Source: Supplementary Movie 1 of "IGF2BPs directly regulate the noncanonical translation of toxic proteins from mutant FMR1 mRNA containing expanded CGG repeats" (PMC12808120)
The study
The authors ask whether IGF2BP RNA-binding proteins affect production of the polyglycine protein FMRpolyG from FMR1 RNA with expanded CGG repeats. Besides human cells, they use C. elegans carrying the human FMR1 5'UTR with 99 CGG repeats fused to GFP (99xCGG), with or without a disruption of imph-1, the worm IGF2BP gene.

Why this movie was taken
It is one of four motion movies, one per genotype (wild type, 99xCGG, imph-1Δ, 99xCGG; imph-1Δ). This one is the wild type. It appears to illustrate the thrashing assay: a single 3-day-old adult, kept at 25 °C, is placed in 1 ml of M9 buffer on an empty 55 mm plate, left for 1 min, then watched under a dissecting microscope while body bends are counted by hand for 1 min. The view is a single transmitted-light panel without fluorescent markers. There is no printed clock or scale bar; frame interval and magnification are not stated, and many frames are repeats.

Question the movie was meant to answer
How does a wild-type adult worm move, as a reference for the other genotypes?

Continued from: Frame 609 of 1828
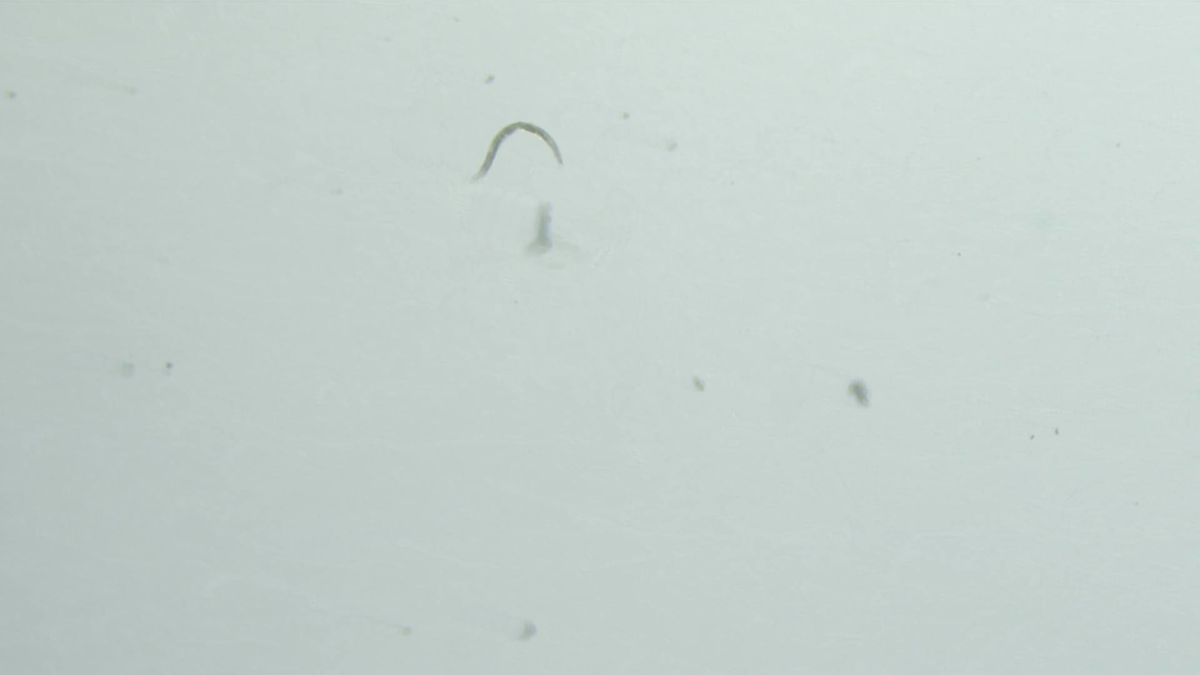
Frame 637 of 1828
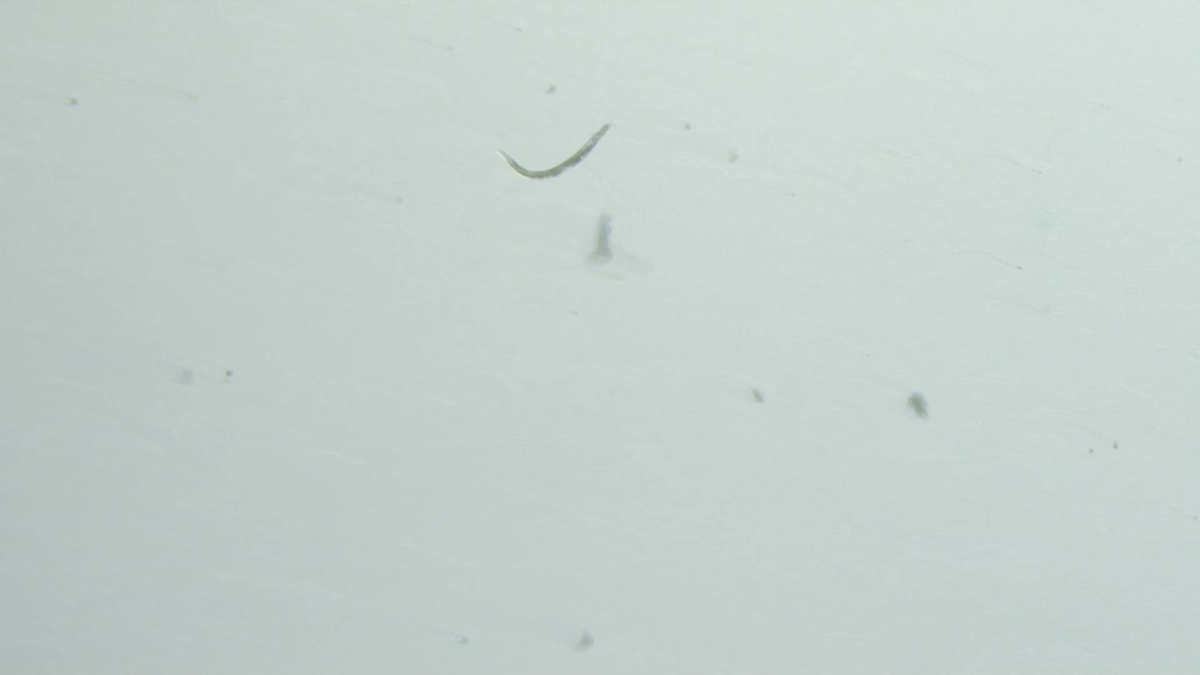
The worm returns from its sharp turn to regular forward swimming, and its strokes shorten again, so the slowing lasted only while the bends were deep. It repeats the same sequence almost exactly: the head end leads the body through an S, into a shallow arc, then hooks back and deepens into the opposite arc before the S returns. Matching postures recur about 20 movie frames apart, giving nearly one and a half cycles here.

Relative to the debris, the animal advances about a tenth of its length per cycle toward the end that starts each bend, as in earlier straighter swimming.

The arcs are still deeper on the side it turned toward, and the heading shifts about 12° that way. The asymmetry is about half that of the near-ring stroke and the turn per stroke is also well under half. Turning to this side may therefore be graded with bend depth, and the near-ring bend may be a strong version of the same command rather than a separate one. Body tilt could still exaggerate the difference.

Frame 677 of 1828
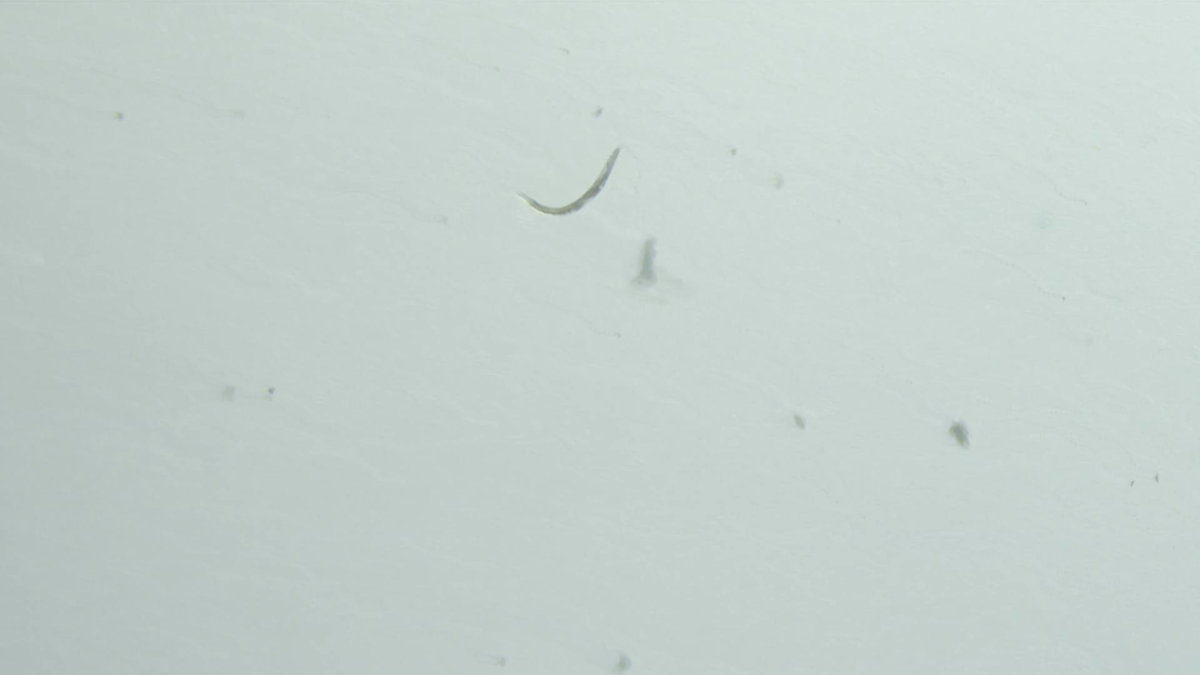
The worm holds a steady forward swim for two more cycles, so its motor circuit is repeating almost the same pattern of muscle activation each time. A moderate arc to one side gives way to a hook in the head half toward the other; the head end then opens while that bend persists behind it, and the first arc returns. This order again shows bends passing from head to tail.

Each cycle lasts about 19 movie frames, slightly shorter than the strokes around the sharp turn and equal to those before it.

The hooked bends remain deeper on the side of the recent sharp turn, but by less than before, and the heading shifts by less than 10° that way. Turning thus shrinks along with the asymmetry. Relative to the debris, the worm still gains about a tenth of its length per cycle, with no sign of slowing or fatigue here.

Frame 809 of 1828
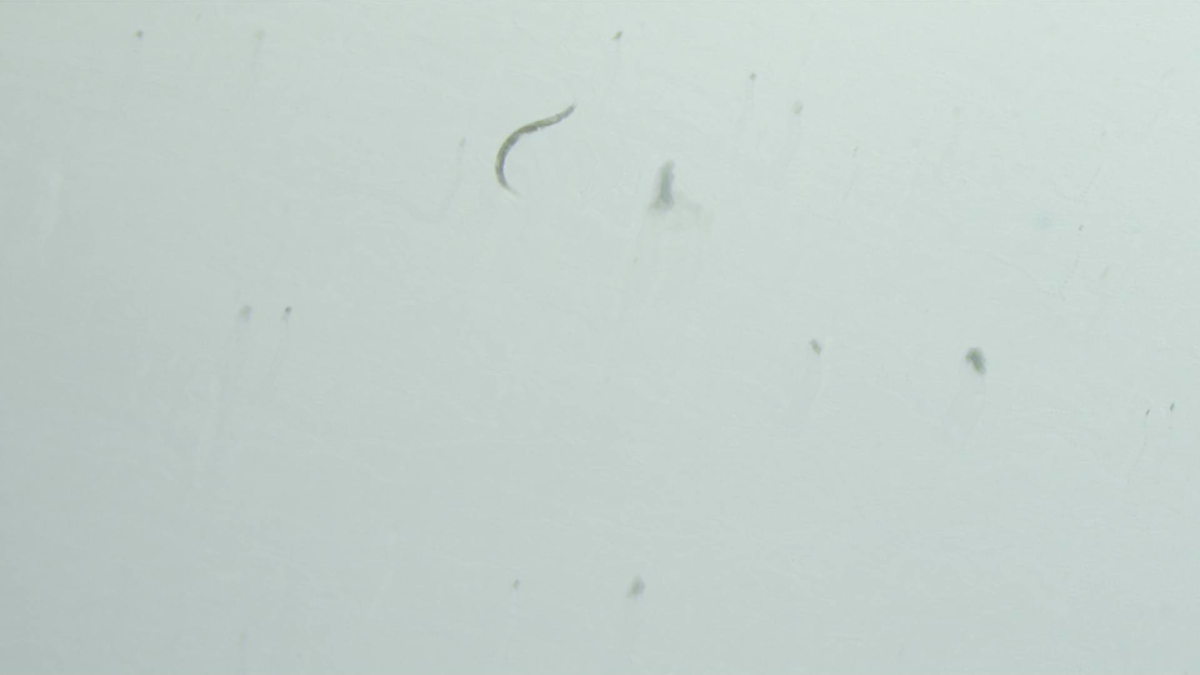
The worm keeps up its forward stroke while its heading changes in a short burst, so the motor circuit probably adds a brief bias to one side over a continuing rhythm. Over six cycles the heading moves nearly 40° to the left, the same side as the recent sharp turn. Almost all of it comes in two neighbouring strokes near the middle of the interval, each worth a little over 20°; before and after them the path is almost straight.

In these two strokes the body curls into a deep U. The head end hooks inward and the bend then spreads back while the head opens again, so it is still passed from head to tail. These strokes last about 22 to 24 movie frames, against 19 to 20 on either side. This repeats what the near-ring turn showed: a deeper bend, a longer stroke and a larger turn go together.

Relative to the debris, the worm gains about half a body length, again near a tenth per cycle. Both opposing bends persist, giving no clear sign of fatigue.

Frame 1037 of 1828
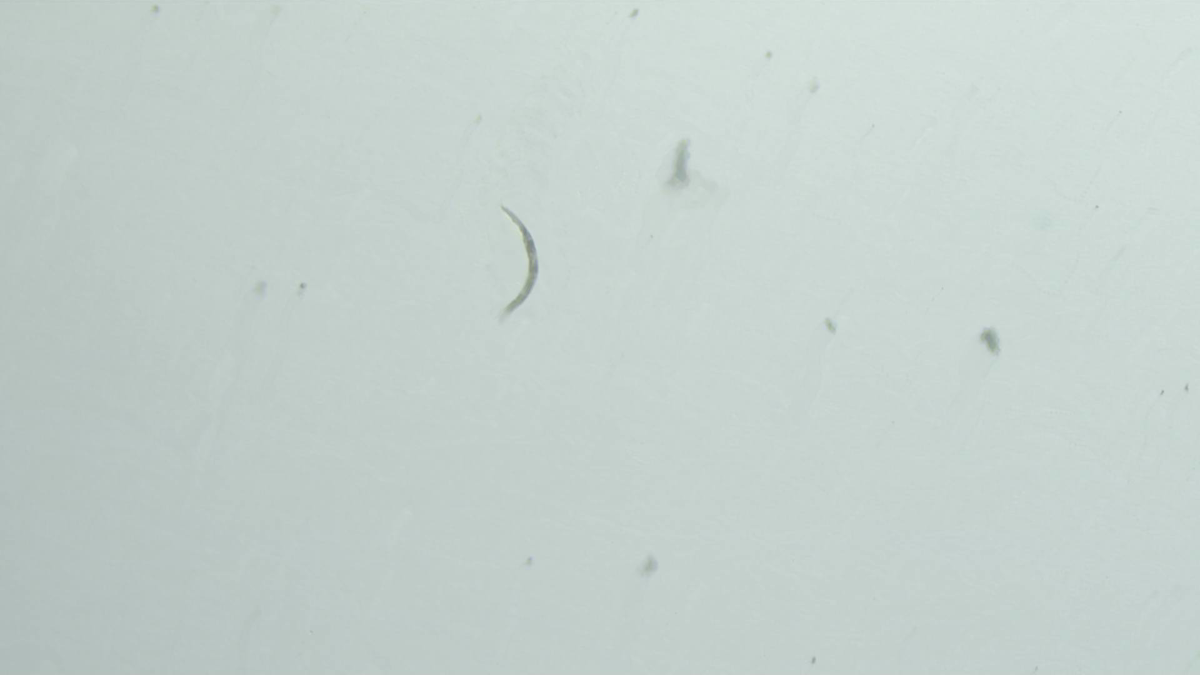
The worm sustains forward swimming and its path straightens, so the motor circuit is probably keeping its rhythm while the steering bias weakens. Relative to the debris, the animal gains slightly more than one body length toward the head end in about 11 cycles, again a tenth of a body length each. The heading moves about 40° to the left over the first six strokes, in small and uneven steps, and then hardly changes.

Both full opposing arcs and both S shapes recur. Arcs on the favoured side are clearly deeper while the path curves, and become nearly equal to the others once it straightens. This supports a graded link between bend asymmetry and turning, although single strokes scatter and body tilt may also matter.

Strokes last about 20 to 23 movie frames and vary from one to the next, so the rhythm is steady but not clocklike. Thrust per cycle holds up, with no visible fatigue.

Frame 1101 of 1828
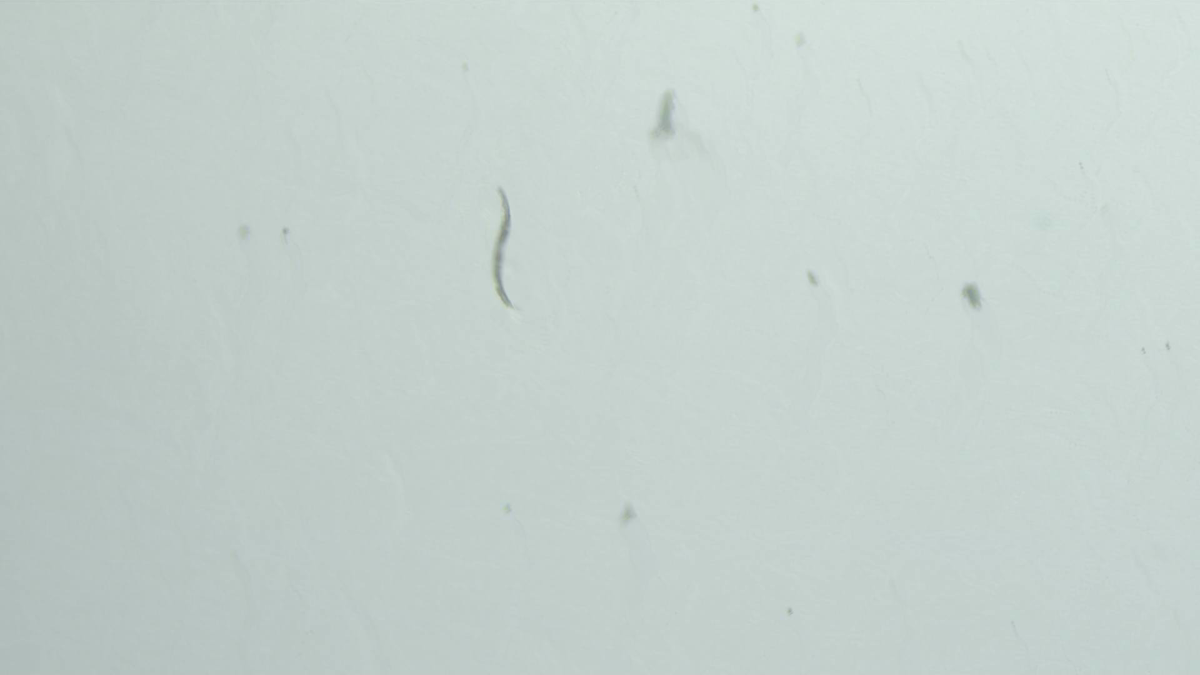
The worm keeps swimming forward for about three more cycles with little lasting turn, so its motor circuit is probably holding the stroke rhythm while the steering bias has largely faded. Similar tail-half bends recur at about 21-frame spacing, and the last two S shapes are also about 21 frames apart, close to the earlier period of about 20. Arcs on the opposite side recur less exactly: one sits nearer the head and the next has already passed toward the tail. This is probably real variation between strokes, since the first cycle is two to three movie frames longer than the others and holds the deepest bend.

Both sides still bend strongly, so opposing muscles continue to alternate without obvious weakening. Although the whole field shifts late on, the worm gains about a quarter of its length headward relative to the debris, close to a tenth per cycle. Neither rhythm nor thrust shows visible fatigue.

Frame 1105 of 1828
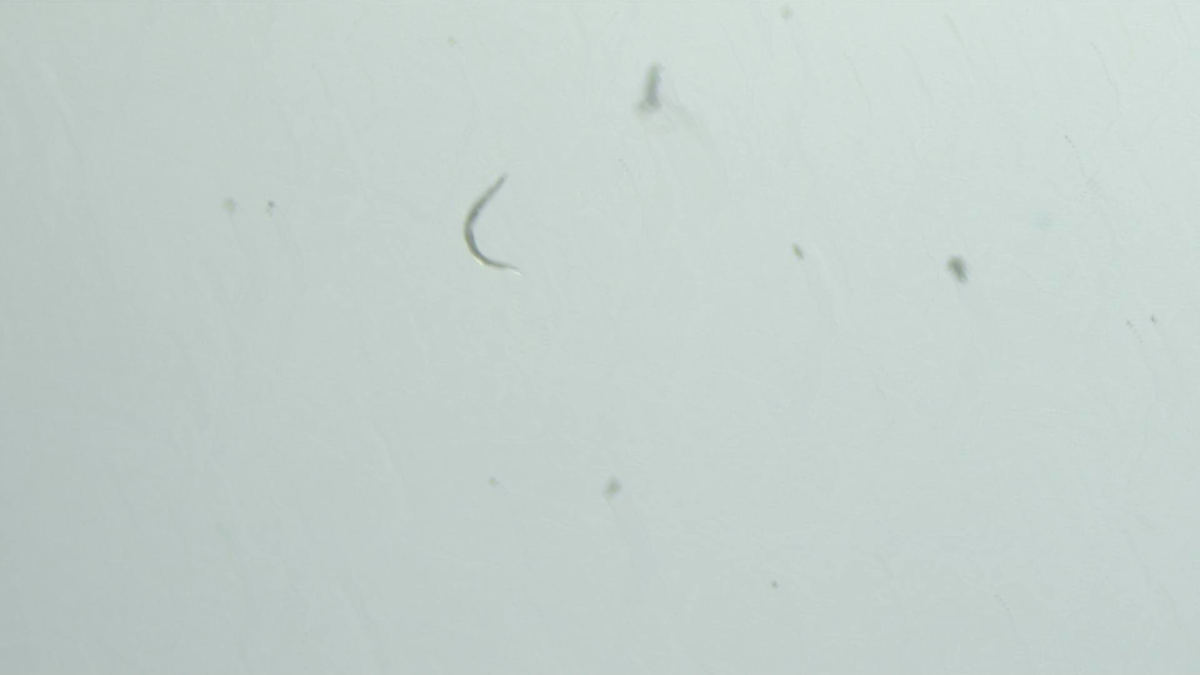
The worm passes the new bend from its head half into the middle of the body, so an S becomes one deep C as the stroke builds. The curve already present behind the pale leading end deepens and spreads back, while the opposite curve in the tail half is lost and those segments become almost straight. Probably, muscle on the inner side is being recruited tailward as the opposing tail-half muscle is released. This order again fits forward swimming with the pale end as the head. The head tip has already straightened and may curl slightly outward, perhaps the first hint of the next stroke.

Once the whole-field shift is allowed for, both ends swing toward the inside of the arc and the midbody moves the other way, so the body recoils with little net advance, as in the earlier stroke. The C is reached by frame 1103; worm and debris are then both unchanged, which indicates a repeated frame rather than a held contraction.

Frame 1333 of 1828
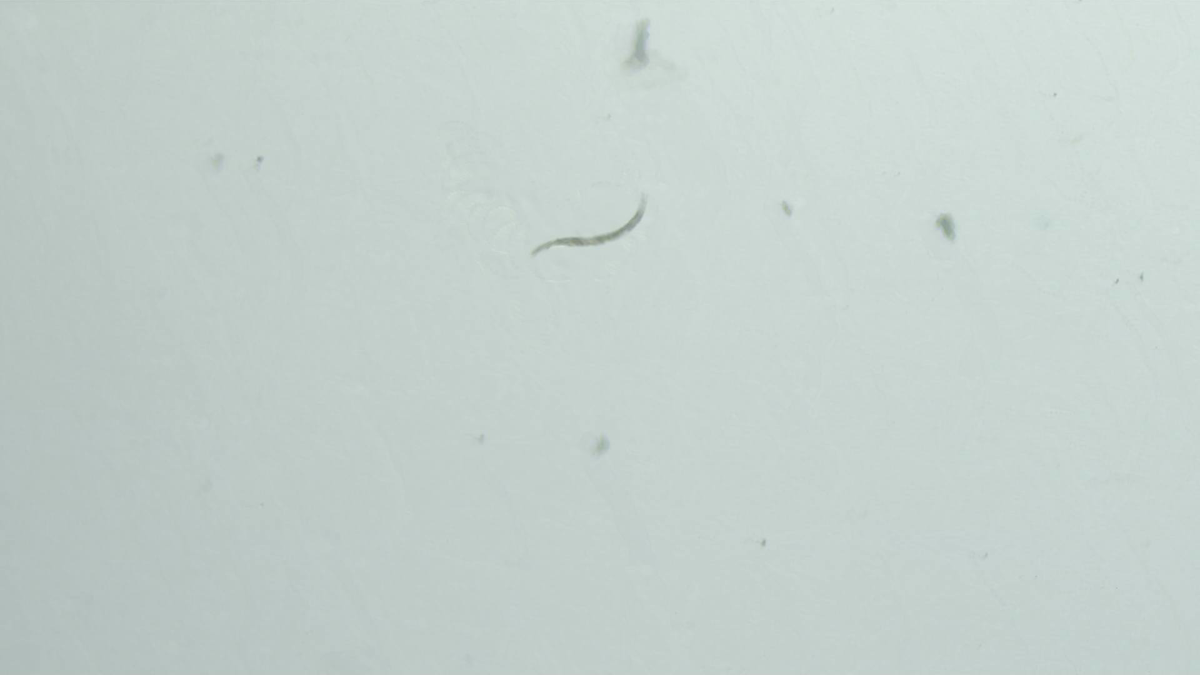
The worm keeps swimming forward while a turning bias returns, so the loss of steering was temporary. Its heading swings by roughly 110° to the left, toward the inside of the deep C it had just formed, and most of this comes in two bursts. In the first, one stroke curls the body almost into a ring and turns it by about 30°. Four cycles later another stroke forms a tight U, and it and the next turn the body by nearly 40° together. Between the bursts the path is almost straight.

In both strokes the head end curls in first and the bend spreads back as the head reopens, so the ordinary head-to-tail order is kept. The arcs to the other side stay much shallower, which again favours unequal bending as the steering mechanism, probably through a brief boost to one side's muscle.

These are also the slowest strokes so far, about 29 and 28 movie frames, against 20 to 23 for the others. A deeper bend thus takes longer before the switch, as at the earlier sharp turns. Relative to the debris, the animal advances nearly one body length in about 10 cycles, close to a tenth per cycle, with no visible pause, reversal or fatigue.

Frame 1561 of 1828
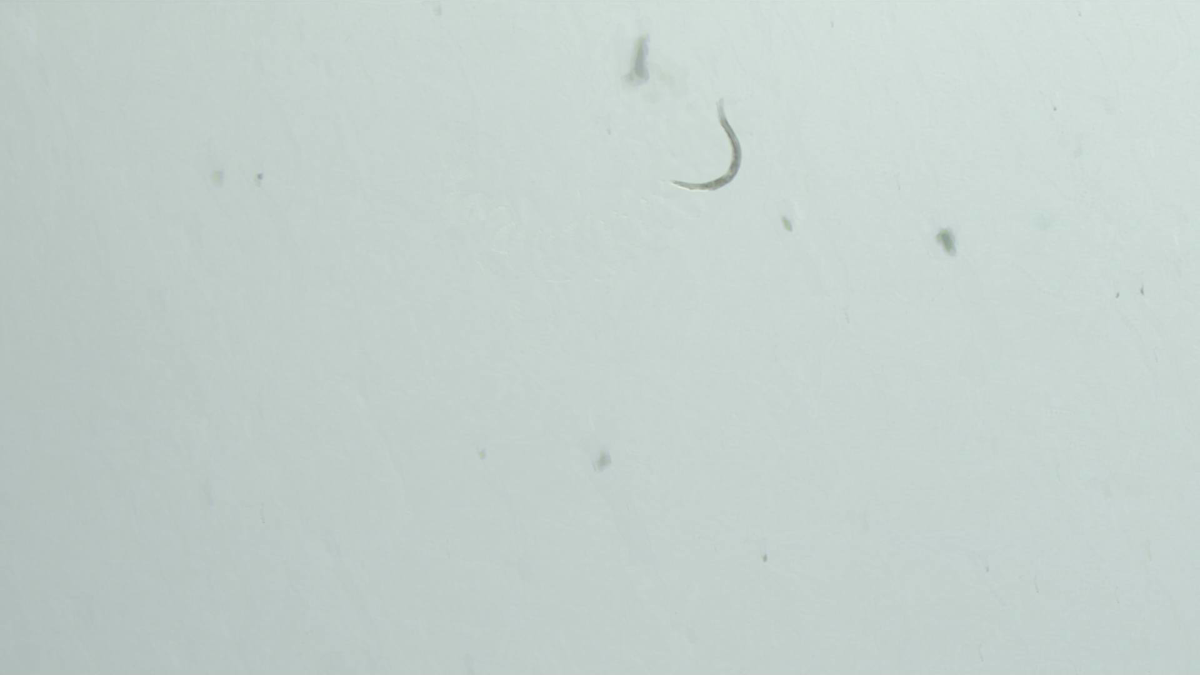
The worm swims on with a fairly regular rhythm, completing about 11 cycles that last roughly 18 to 23 movie frames, 20 on average. After the slow turning strokes the stroke time has therefore returned to its earlier value, which argues against fatigue as the cause of the slowing. Within each cycle the body still passes from an S led by the head end through one C, the mirror-image S and the opposite, deeper C.

Relative to the debris, the animal gains slightly more than one body length headward, again about a tenth per cycle. Its heading turns by nearly 40° toward the inside of the deeper C over the first two-thirds of the interval and then drifts back by about 15°, so the steering bias weakens and slightly reverses while the stroke continues.

In those last strokes the arcs on the favoured side are still somewhat deeper, yet the path bends gently the other way. Bend asymmetry therefore tracks the large turns well but predicts small ones only loosely.

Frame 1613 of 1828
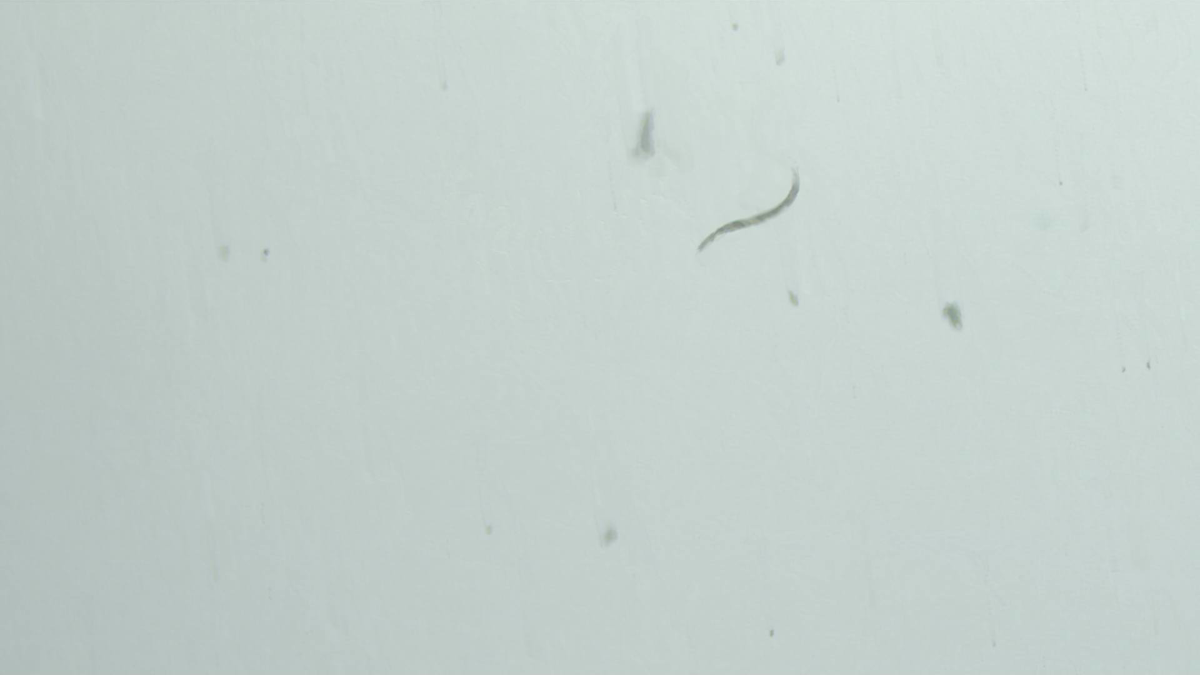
The worm alternates its bending side at every sampled moment, direct evidence that opposing body-wall muscles keep switching on time. These moments fall slightly under half a cycle apart, and the head half curves one way, then the other, through seven successive postures without a missed stroke. From the deep C to the final S is about two and three-quarter cycles in 52 frames, a period near 19, within the earlier range. Individual cycles differ by a frame or two, so stroke-to-stroke variation is slight.

Allowing for the field shift, the animal gains about a quarter of its length headward, just under a tenth per cycle. Its heading changes by about 10°, slightly away from the deeper C, so that posture again predicts small turns poorly; the opposite strokes stay shallower even at their peak. The rhythm continues through the field shift without a visible reversal or pause, and with no sign of fatigue.

